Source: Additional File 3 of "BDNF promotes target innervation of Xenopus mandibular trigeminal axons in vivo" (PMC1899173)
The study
The authors ask what the neurotrophin BDNF does in the development of trigeminal sensory axons in Xenopus embryos. They block its translation with an antisense morpholino injected into early embryos, then examine axons, cell death and behaviour.

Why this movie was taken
It is part of a set testing the mechanosensory response of whole embryos; companion movies show uninjected, control-morpholino and NT3-morpholino embryos. Here a group of X. tropicalis embryos at stage 32 (hatching stage), injected with BDNF morpholino at the one-cell stage (5-8 ng by the general methods), is filmed in a dish in ordinary light. The embryos are the small dark elongated bodies on a yellow background; no fluorescent marker is visible. In the paper's test, embryos are lightly touched with an object such as forceps. There is one view, filling the upper left of the frame; the grey strip and black areas are empty. The field of view differs between the first and last frames. No clock, frame interval or scale bar is given.

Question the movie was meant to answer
How do embryos injected with BDNF morpholino behave when touched or disturbed?

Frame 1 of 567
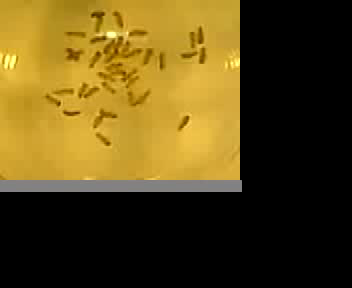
These hatching-stage *Xenopus tropicalis* embryos carry a simple touch-to-movement circuit. In *Xenopus*, trigeminal neurons send free nerve endings into the head skin and cement gland, while Rohon-Beard neurons in the spinal cord supply the trunk and tail. A touch fires these endings, hindbrain and spinal interneurons relay the signal, and motor neurons contract the segmented muscle. In hatchling *X. laevis* the body first flexes to one side, toward or away from the touch, and then often swims off with alternating left-right bends (PMC4594238). The skin itself can also conduct an impulse that triggers swimming.

The BDNF morpholino blocks translation of a neurotrophin that may help sensory axons grow, branch or survive. Touch therefore asks whether the whole pathway still works. A weak response could come from poor skin innervation, but also from faulty central synapses, weak muscle or general delay. Because the morpholino went in at the one-cell stage, it should reach every tissue, so behaviour alone cannot locate the fault.

Several dozen embryos now lie loosely clustered, with a few apart. Their elongated, mostly straight bodies show that the body axis has extended, with no tight coil typical of a flexion reflex. No probe is evident. One frame cannot establish stillness, and undisturbed embryos of this age normally rest much of the time, so this posture is not yet evidence of a sensory defect.

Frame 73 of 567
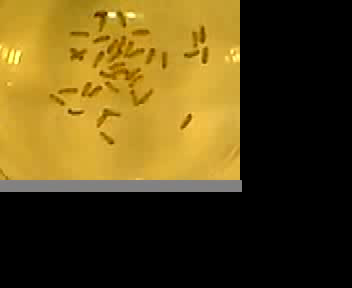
The embryos' swimming circuits stay silent over this interval. Every embryo keeps its place and angle relative to its neighbours, including the crossed pair, the V-shaped pair and the isolated embryo. The whole group shifts together by a small, back-and-forth amount, which points to movement of the camera or dish rather than swimming. No embryo visibly coils or leaves the cluster, though a twitch shorter than the sampled gaps could be missed.

This supports real rest, which the first frame alone could not show, but it still says little about BDNF. No probe touches the skin, so the sensory endings have not been clearly challenged. In other work, hatching-stage *Xenopus* mostly rest when undisturbed, often attached by cement-gland mucus, with inhibitory input helping to keep the motor circuit quiet. If the dish itself was nudged, that stimulus was too weak or diffuse to trigger visible swimming, and without the control movies it cannot be read as a deficit.

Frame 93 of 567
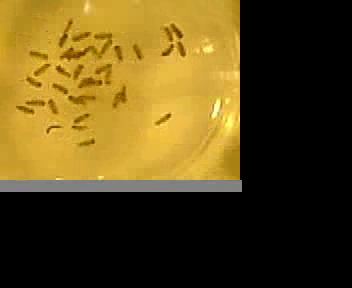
The embryos are now being carried by moving water, while their own swimming circuits show no clear sign of firing. They hold their places relative to one another until about frame 88, then by frame 91 nearly all have shifted and turned as the dish is evidently moved or swirled. The group of four turns much the same way as its nearest neighbours, and most bodies stay straight as they rotate. Swimmers would instead bend and scatter along their own head-first paths. Such easy displacement also means that few are firmly anchored by cement-gland mucus, which the last note offered as a possible aid to rest.

This is the first real disturbance, and flow and collisions probably deform the skin somewhat. It should be an adequate stimulus, because in the companion movies uninjected and control-morpholino embryos flex and swim when their dish is disturbed in a similar way. The lack of obvious escape here therefore fits weak sensory drive after BDNF knockdown, although the strength of the swirl was not matched and brief flexions could be hidden.

One embryo at the edge may show such a flexion. It lay gently curved at rest, looks nearly straight at frames 89 and 91, and is sharply hooked at 93. A curved body rolling in the flow could also look straight and bent in turn.

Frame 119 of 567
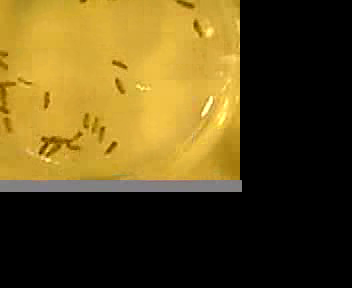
The embryos are still being carried by the water, and their motor circuits show no clear sign of driving the movement. As the swirl goes on, the cluster opens up and its middle empties. Embryos collect in loose groups toward the periphery, and some leave the view. Neighbours travel together and tumble as mostly straight bodies, as flow would carry them. The drift slackens from about frame 112 to 118 and picks up again at 119. In the lull one of two embryos left near the middle still turns, but without visibly bending. The embryo that was hooked at frame 93 looks straight from 94 on.

This is a stronger test than the first displacement, because embryos now jostle and pile against one another. In other work on *Xenopus*, brief skin contact can trigger flexion or swimming that outlasts the stimulus. None clearly continues through the lull, which fits weak touch-to-motor drive after BDNF knockdown. However, pressure on the head or cement gland can also stop swimming in normal embryos (PMC8699619), and single embryos cannot be followed through the fastest drift. The few V or C shapes are probably touching pairs, so brief flexions remain possible.

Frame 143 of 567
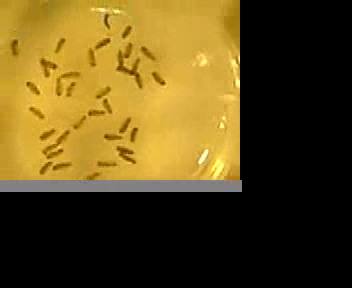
The embryos are swept around once more and then come to rest with the water, which suggests that their swimming circuits were not driving the motion. The peripheral groups break up, stream back across the dish and spread into loose clusters by frame 135. By frames 139-143 neighbours hold nearly the same spacing and angles, and the remaining shift is shared with the dish or camera.

That near-simultaneous stop is informative. In the companion movies, uninjected and control-morpholino embryos go on flexing and swimming well after a similar swirl has died down, so they stop at different times. No clear swimmer persists here, which fits poor touch-to-motor drive after BDNF knockdown. The contrast makes an ineffective stimulus less likely, though the swirls were not matched in strength, and muscle weakness remains possible.

A few embryos look curved during the drift. One of a pair travelling near the middle is arced at frame 122, straighter at 125 and arced again at about 127, and another near the dish edge is still bent at 143. These could be brief flexions, or curved bodies rolled by the water so that the bend comes in and out of view.

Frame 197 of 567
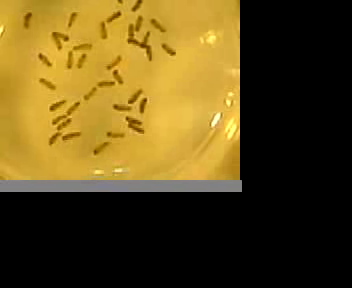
The embryos' swimming circuits stay silent after the swirl. From frame 143 to 197 the embryos keep their spacing and angles, including the touching chain, the V-shaped pair and the nearly end-to-end row, while the whole group shifts together with the dish or camera. No embryo visibly swims off or coils, so the disturbance has left no lasting or delayed swimming. Contact between resting neighbours does not set it off either, though steady contact is a poor stimulus because touch endings respond best to sudden deformation.

The bent embryo near the dish edge, which I left open as a flexion or a fixed curve, eases from a clear bend to a gentler arc by about frame 154 and keeps that arc until it starts to leave the view. Part of its bend may therefore have been a weak flexion relaxing, or a slight roll of the body as it settled; the arc that remains is more likely fixed.

This quiet differs from the companion movies. There some uninjected, control-morpholino and NT3-morpholino embryos go on moving after a swirl, and control-morpholino embryos hardly stop. The contrast fits weak sensory drive after BDNF knockdown, but it cannot separate sensory loss from weak motor output.

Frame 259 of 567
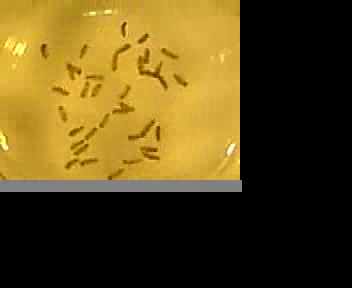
The embryos' swimming circuits stay quiet until about frame 258, then a fresh disturbance starts to move the bodies passively. Through that long rest the embryos keep their spacing and angles, apart from shifts shared with the dish or camera, so the earlier swirl still has no delayed motor effect.

At frame 259 some embryos have turned and slid by different amounts. Many rotate slightly the same way, one in the central chain swings against its neighbour, and one at the cluster's outer edge turns the opposite way. The dish's reflections move at the same time, so uneven water flow is the likeliest driver. The bodies stay mostly straight, and none shows the tight flexion or head-first escape expected from touch-evoked firing.

The opposite turn could hide a single brief twitch, since a flexion can relax between frames. Poor sensory drive after BDNF knockdown still fits, but no probe is visible, so directed touch remains untested.

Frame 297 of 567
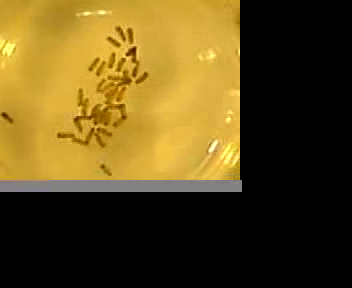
The embryos gather into a central heap, most likely swept there by circulating water rather than by their own swimming. The drift that began just before frame 259 strengthens: neighbours separate and turn by frame 272, converge by 278, and lie packed and overlapping by 284. Circulating water tends to collect sunken, passive bodies at the centre of a dish. After small settling turns, the heap keeps its arrangement from about frame 285 to 297, apart from a shift shared with the dish or camera.

This crowding probably gives the skin its strongest contact so far, yet no embryo visibly swims out or shows a clear coil. Control-morpholino embryos are also swept into a clump in their companion movie, but there several flex or swim off along the rim afterwards. That strengthens the case for weak touch-to-motor drive after BDNF knockdown, perhaps through poor skin innervation, though weak muscle or contact-induced inhibition could also keep these embryos still. A bright arc crosses the heap at frame 278 and forms a ring by 280. It is most likely glare on rippled water, as similar streaks cross the control dishes, so direct touch is unproven. Brief twitches during the fast drift could be missed.

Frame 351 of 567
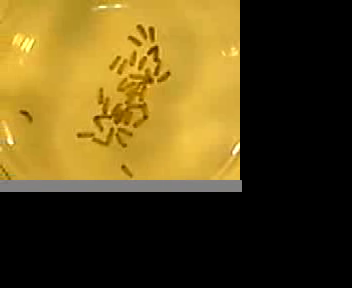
The embryos in the heap keep their swimming circuits silent, but one isolated embryo near the dish edge bends by itself. It lies straight up to frame 300, is bent at 301 and then holds that arc to frame 351. Its neighbours and the heap do not move with it, so a new swirl is not the cause. A touch-evoked flexion should relax quickly, so this is not a typical reflex. A small twitch or a loss of balance may have rolled a permanently curved body onto its side, showing a bend that was hidden from above; a lasting muscle contraction is the alternative.

Elsewhere nothing is set off by the crowding. The fan of three, the V-shaped pair, the crossed bodies and the chain of touching embryos hold their spacing and angles, while everything shifts together with the dish or camera. No embryo visibly wriggles free or swims out, so neither the sweep into the heap nor the continued skin contact has started lasting or delayed swimming.

This repeats the quiet seen after the first swirl, while some embryos in the companion control movies keep moving after theirs. It fits weak touch-to-motor drive after BDNF knockdown, although steady contact excites touch endings poorly and no probe is visible here.

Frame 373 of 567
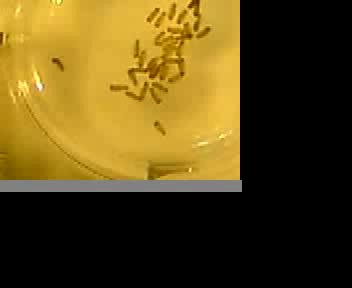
The embryos' swimming circuits remain silent, and this interval adds no new challenge to the skin. From frame 351 to 373 the V-shaped pair, the crossed bodies and the touching chain keep their spacing and angles, while the fan of three holds its arrangement until it leaves the view. The embryos, the dish rim and the glare all shift together, so the camera was most likely re-aimed over dish and water that stayed still. Unlike the earlier swirls, this move probably bent no sensory endings, so the absence of flexion or swimming cannot be scored as a failed response.

The isolated embryo near the rim still keeps the arc it took up near frame 301. So long a hold makes a brief reflex unlikely and leaves a rolled, curved body or a lasting contraction. Sustained rest still fits weak touch-to-motor drive after BDNF knockdown, but normal embryos also rest, and no probe is seen touching any embryo.

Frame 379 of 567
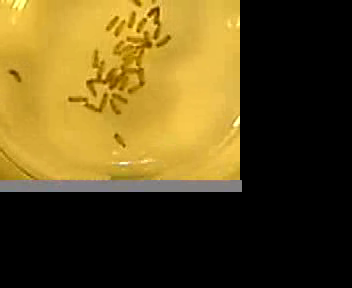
The embryos' swimming circuits stay silent through another short shift of the scene. The crossed bodies, the V-shaped pair, the ring-like chain and the two lone embryos keep the same spacing and angles from frame 373 to 379, while all of them move together in steps. No embryo flexes or breaks formation, and the arc of the isolated one is unchanged, as a curved body lying on its side would keep it.

The surface glare now shifts differently from the embryos, so the viewing angle changed or the dish itself was moved or tilted. If the dish moved, the water did not shear the embryos apart as it did in the earlier swirls, so the touch endings in their skin were probably barely deformed. The continued quiet is therefore compatible with weak touch-to-motor drive after BDNF knockdown but adds no real test of it. No probe touches an embryo here.

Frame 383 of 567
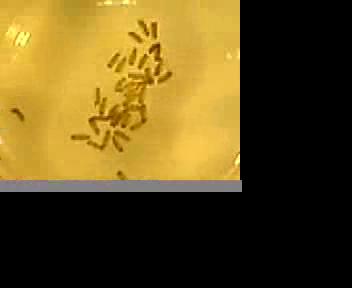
The embryos' swimming circuits stay silent, and nothing here newly challenges the skin. From frame 379 to 383 the crossed bodies, the V-shaped pairs and the touching chain keep their spacing and angles while the whole group shifts together. The surface glare now moves by nearly the same amount, so a re-aimed camera is more likely than the moved dish I left open in the last note. The touch endings were therefore probably not deformed.

The shift brings three embryos back into view at the cluster's far end, most likely the fan of three that left earlier. They still lie in a fan, which suggests that they did not swim away while unseen, though a brief twitch could have been missed. The isolated embryo keeps its arc. This continued rest is compatible with weak touch-to-motor drive after BDNF knockdown, but without a visible touch it does not test it.

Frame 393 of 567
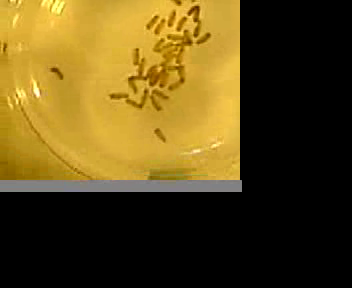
The embryos' swimming circuits stay silent while the view moves across the dish. From frame 383 to 393 the crossed bodies, the V-shaped pairs and the touching chain keep their spacing and angles, and the rim shifts with them, so the camera was most likely re-aimed again and the touch endings were probably not deformed. The fan of three largely leaves the view because of this shift, with no sign of swimming. The isolated embryo nearer the rim keeps its arc, and the other lone embryo, now fully in view, lies straight and still.

A blurred dark shape is in view by the rim at frame 393. It lies in the same place relative to the lone embryo as it did at frames 373-377, so it is a stationary object beneath or beyond the dish rather than a hand or tool approaching. The quiet therefore remains compatible with weak touch-to-motor drive after BDNF knockdown without testing it.

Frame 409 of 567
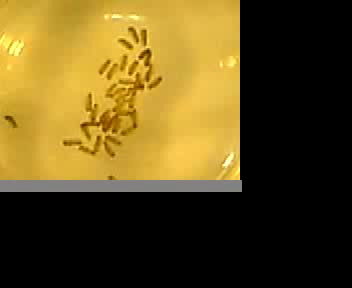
The embryos' swimming circuits stay silent, and no new stimulus reaches the skin. From frame 393 to 409 the crossed bodies, the V-shaped pairs and the ring-like chain keep their spacing and angles while the whole group shifts together, as a re-aimed camera would produce. The fan of three comes fully back into view in its old arrangement, so those embryos probably did not swim while out of sight. The isolated embryo has now kept its arc for about a hundred frames, far longer than it has stayed bent if a touch reflex were the cause, so a curved body lying on its side is the likelier reading.

The dark shape by the rim holds its position relative to the embryos until it leaves the view, again as a stationary object would.

With no touch or water flow evident, this rest remains compatible with weak touch-to-motor drive after BDNF knockdown but does not test it.

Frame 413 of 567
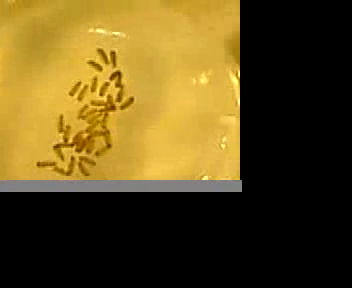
The embryos' swimming circuits stay silent, and nothing visible newly stimulates the skin. From frame 409 to 413 the fan of three, the V-shaped pairs, the crossed bodies and the ring-like chain keep their spacing and angles as the whole group shifts in two quick steps. No embryo coils or breaks formation. The two lone embryos leave the view in the direction of this shared shift, so their disappearance is not evidence of swimming.

The glare nearest the fan moves less than the embryos, so a slight tilt or push of the dish cannot be excluded beside a re-aimed camera. If the dish did move, the water did not shear even loosely touching neighbours apart, so their touch endings were probably barely deformed. The rest remains compatible with weak touch-to-motor drive after BDNF knockdown, but without a visible probe it does not test it.

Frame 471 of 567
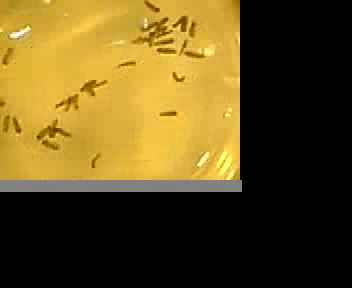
The embryos' swimming circuits stay silent until about frame 456; then a third strong disturbance breaks up the heap, and water rather than swimming most likely carries the embryos. Up to then the fan of three, the crossed bodies and the ring-like chain hold their arrangement, and lone embryos come back into view as the scene shifts, so the earlier disappearances were probably not escapes. At frame 457 the bodies have begun to turn, by 461 the heap is torn apart, and by 471 the embryos lie in a far cluster, a row of small clumps and scattered singles. The surface glare changes too, as it would if the dish were swirled.

Most bodies remain straight, which again fits weak touch-to-motor drive after BDNF knockdown. One single embryo, however, is sharply bent from about frame 467 to 471, the best candidate yet for a flexion, and a second is briefly hooked near 468. If they soon straighten, some reflex may survive, although a curved body rolling in the flow could look the same; a lasting bend would mean fixed curvature. Another's gentler arc may be the curvature seen before. Scattering alone cannot exclude brief swimming during the fast phase, and no probe is visible.

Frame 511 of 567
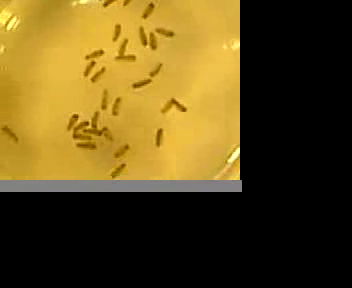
The water carries the embryos through the last of the swirl and then sets them down, with no clear swimming outlasting it. At frame 478 many lie strung along the curve of the rim, as circulating flow would arrange them. They are redistributed across the dish by 484 and settled by about 490. From then to 511 the touching pairs, the T-shaped pair and the tight clump keep their spacing and angles, while a shared shift moves some embryos out of view and brings others in. One body in the clump looks hooked and stays so.

This third near-simultaneous stop repeats the pattern after the first swirl, whereas embryos in the companion control movies keep moving after theirs. It again fits weak touch-to-motor drive after BDNF knockdown, though weak muscle would look alike.

The sharply bent embryo opens out as it drifts: it is only gently arced by frame 473 and looks nearly straight by 474-476. A weak flexion relaxing would look like this, so a few embryos may keep some reflex. A fixed curve turning away from view would look similar. Either way, the bend leads to no visible swimming.

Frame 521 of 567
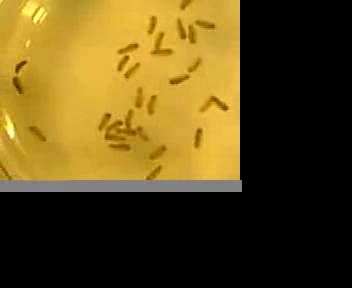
The embryos' swimming circuits stay silent after the third swirl, and nothing visible newly stimulates the skin. From frame 511 to 521 the T-shaped pair, the V-shaped pair, the nearly end-to-end pair and the tight clump keep their arrangement while the whole group and the nearby glare shift together. The slight widening of gaps across the field fits a camera re-aimed and perhaps brought closer, not embryos drifting or swimming apart, so the touch endings were probably not deformed.

The shift brings two embryos near the rim into view. One is gently arced and holds that arc for the few frames it is visible, which is too short to tell a fixed curvature from a sustained bend. The hooked body in the clump also keeps its shape, making a brief flexion less likely there, though overlap with neighbours may create the hook. This rest remains compatible with weak touch-to-motor drive after BDNF knockdown but does not test it.

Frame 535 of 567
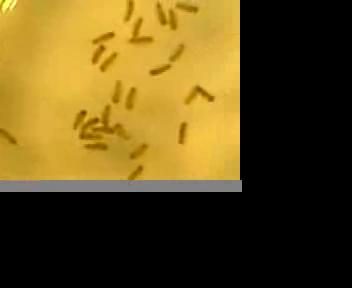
The embryos' swimming circuits stay silent, and no new stimulus visibly reaches the skin. From frame 521 to 535 the T-shaped pair, the V-shaped pair, the nearly end-to-end pair and the tight clump keep their arrangement while everything, including the rim and its glare, shifts together, first one way and then back. The bodies appear slightly larger along with the gaps between them, which supports the closer camera view suggested in the last note rather than embryos drifting apart.

The gently arced embryo by the rim holds its curve until the shift takes it out of view, so fixed curvature becomes somewhat more likely than a brief flexion. The hooked body in the clump is also unchanged.

The third swirl has therefore left no delayed swimming among the embryos in view. That is compatible with weak touch-to-motor drive after BDNF knockdown, but rest without a visible touch does not test it.

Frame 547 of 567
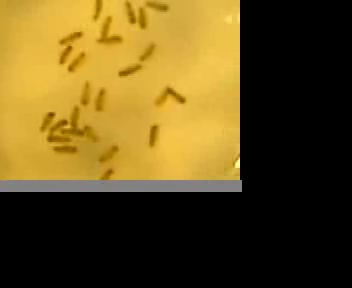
The embryos' swimming circuits stay silent, and nothing visible newly stimulates the skin. From frame 535 to 547 the T-shaped pair, the V-shaped pair, the nearly end-to-end pair and the trio beside the T keep their spacing and angles while the whole group shifts together. The lone embryo at the edge leaves with this shift, still straight, so it did not swim away. The gaps widen slightly and evenly across the field, again as expected from a closer camera, so the touch endings were probably not deformed.

The hooked body in the clump now looks more like two straight bodies meeting at an angle, so overlap is the likelier source of the hook and it is poor evidence for either a flexion or a curved axis.

The long rest after the third swirl remains compatible with weak touch-to-motor drive after BDNF knockdown. Embryos in the companion control movies still shift and swim this long after a swirl, so the stillness is not simply what normal embryos do.

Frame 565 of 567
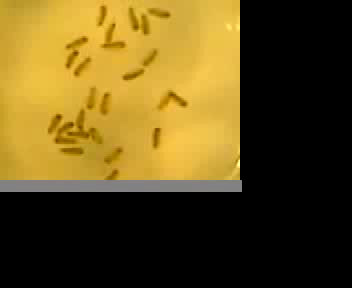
The embryos' swimming circuits stay silent to nearly the end of the movie, with no new stimulus visible at the skin. From frame 547 to 565 the T-shaped pair, the V-shaped pair, the neighbouring trio and the tight clump keep their arrangement while the whole group shifts together. The gaps now narrow slightly and evenly, as a camera drawing back would produce, not embryos gathering.

Across the movie, three strong water disturbances carried and jostled the embryos, and each time they came to rest with no clear swimmer persisting. In the companion movies, disturbances that look similar make uninjected, control-morpholino and NT3-morpholino embryos flex, and at least some swim on after the water slows. The contrast supports weak touch-to-motor drive after BDNF knockdown, probably because too few sensory endings reach or work in the skin. However, no probe is seen touching an embryo, the swirls were not matched in strength, a few bent bodies may be weak flexions, and weak muscle or a faulty central relay would look the same. Axon staining and direct tests of motor output are needed to place the fault in the sensory neurons.

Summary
In other work on hatching-stage *Xenopus*, touch fires trigeminal endings in the head skin and Rohon-Beard endings in the trunk. Hindbrain and spinal neurons relay the signal to motor neurons, which flex the body or drive swimming. BDNF may help sensory axons grow, branch or survive.

Here the BDNF-morpholino embryos rest, mostly straight, until about frame 88. Moving water then carries them in a first disturbance, with a lull at 112-118, and they come to rest together by about 139-142. They stay quiet until about 258, when a second disturbance sweeps them into a heap, packed by 284. The heap persists until about 456, while shared shifts come mostly from the camera; in that time one isolated embryo changes from straight to bent at 301 and stays bent. A third disturbance starts at 457 and the embryos settle by about 490, then rest to the end. No clear swimmer outlasts any disturbance. One embryo sharply bent at 467-471 is nearly straight by 474-476, a possible weak flexion.

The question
When the water is disturbed, BDNF-morpholino embryos are carried passively and show no clear escape or lasting swimming. The best evidence is the near-simultaneous stops around frames 139-142, 285 and 490, and the quiet afterwards (143-258, 285-456, 490-566). Outside the overlapping heap, fewer than 1 in 100 bodies moved independently of its neighbours from one six-frame step to the next.

The companion movies make this a likely deficit. Disturbances that look similar make uninjected, control-morpholino and NT3-morpholino embryos flex, and in the following rests about 2-5%, 12-19% and 4-9% of bodies, respectively, moved independently per step. Some control-morpholino embryos leave the clump and swim along the rim. Before the first disturbance, uninjected and NT3-morpholino embryos also mostly rest, so it is the response that differs.

The movie does not locate the fault. No probe is seen touching an embryo, the swirls were not matched in strength, and brief twitches could be hidden during fast drift. Poor skin innervation, faulty central relay and weak muscle would look alike.

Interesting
1. The failed stimulus is mainly moving water plus jostling, so a sense of flow could be lost as well as touch. *X. laevis* seem to react to currents from about stage 31/32, although one dye study saw no lateral-line organs at stage 32 (PMC8794055), and BDNF-TrkB signalling shapes the zebrafish lateral line (PMC4353718). Confidence that flow sensing matters here is low. Test: compare a fine-hair touch with a calibrated water pulse in each group, and stain lateral-line organs. Embryos slide freely in control dishes too, so loose attachment is not a BDNF effect.

2. Some bends change quickly: the edge embryo between 89 and 94, the isolated one at 301, and the sharply bent one between 471 and 476. They may be weak flexions, which would mean the motor side still works, or curved bodies rolling so that the bend comes in and out of view. The arc held from 301 to 409 is too long for a reflex. Confidence is low for flexion and moderate that some embryos have a curved axis. Test: film individuals at high speed and score curvature under anaesthesia.

3. Most embryos have extended, straight axes despite one-cell injection, suggesting that gross body elongation tolerates this knockdown. Confidence is moderate, because resolution is low and knockdown level is unknown. Test: measure length, somites and BDNF protein, and stimulate muscle or motor neurons directly to check motor output.

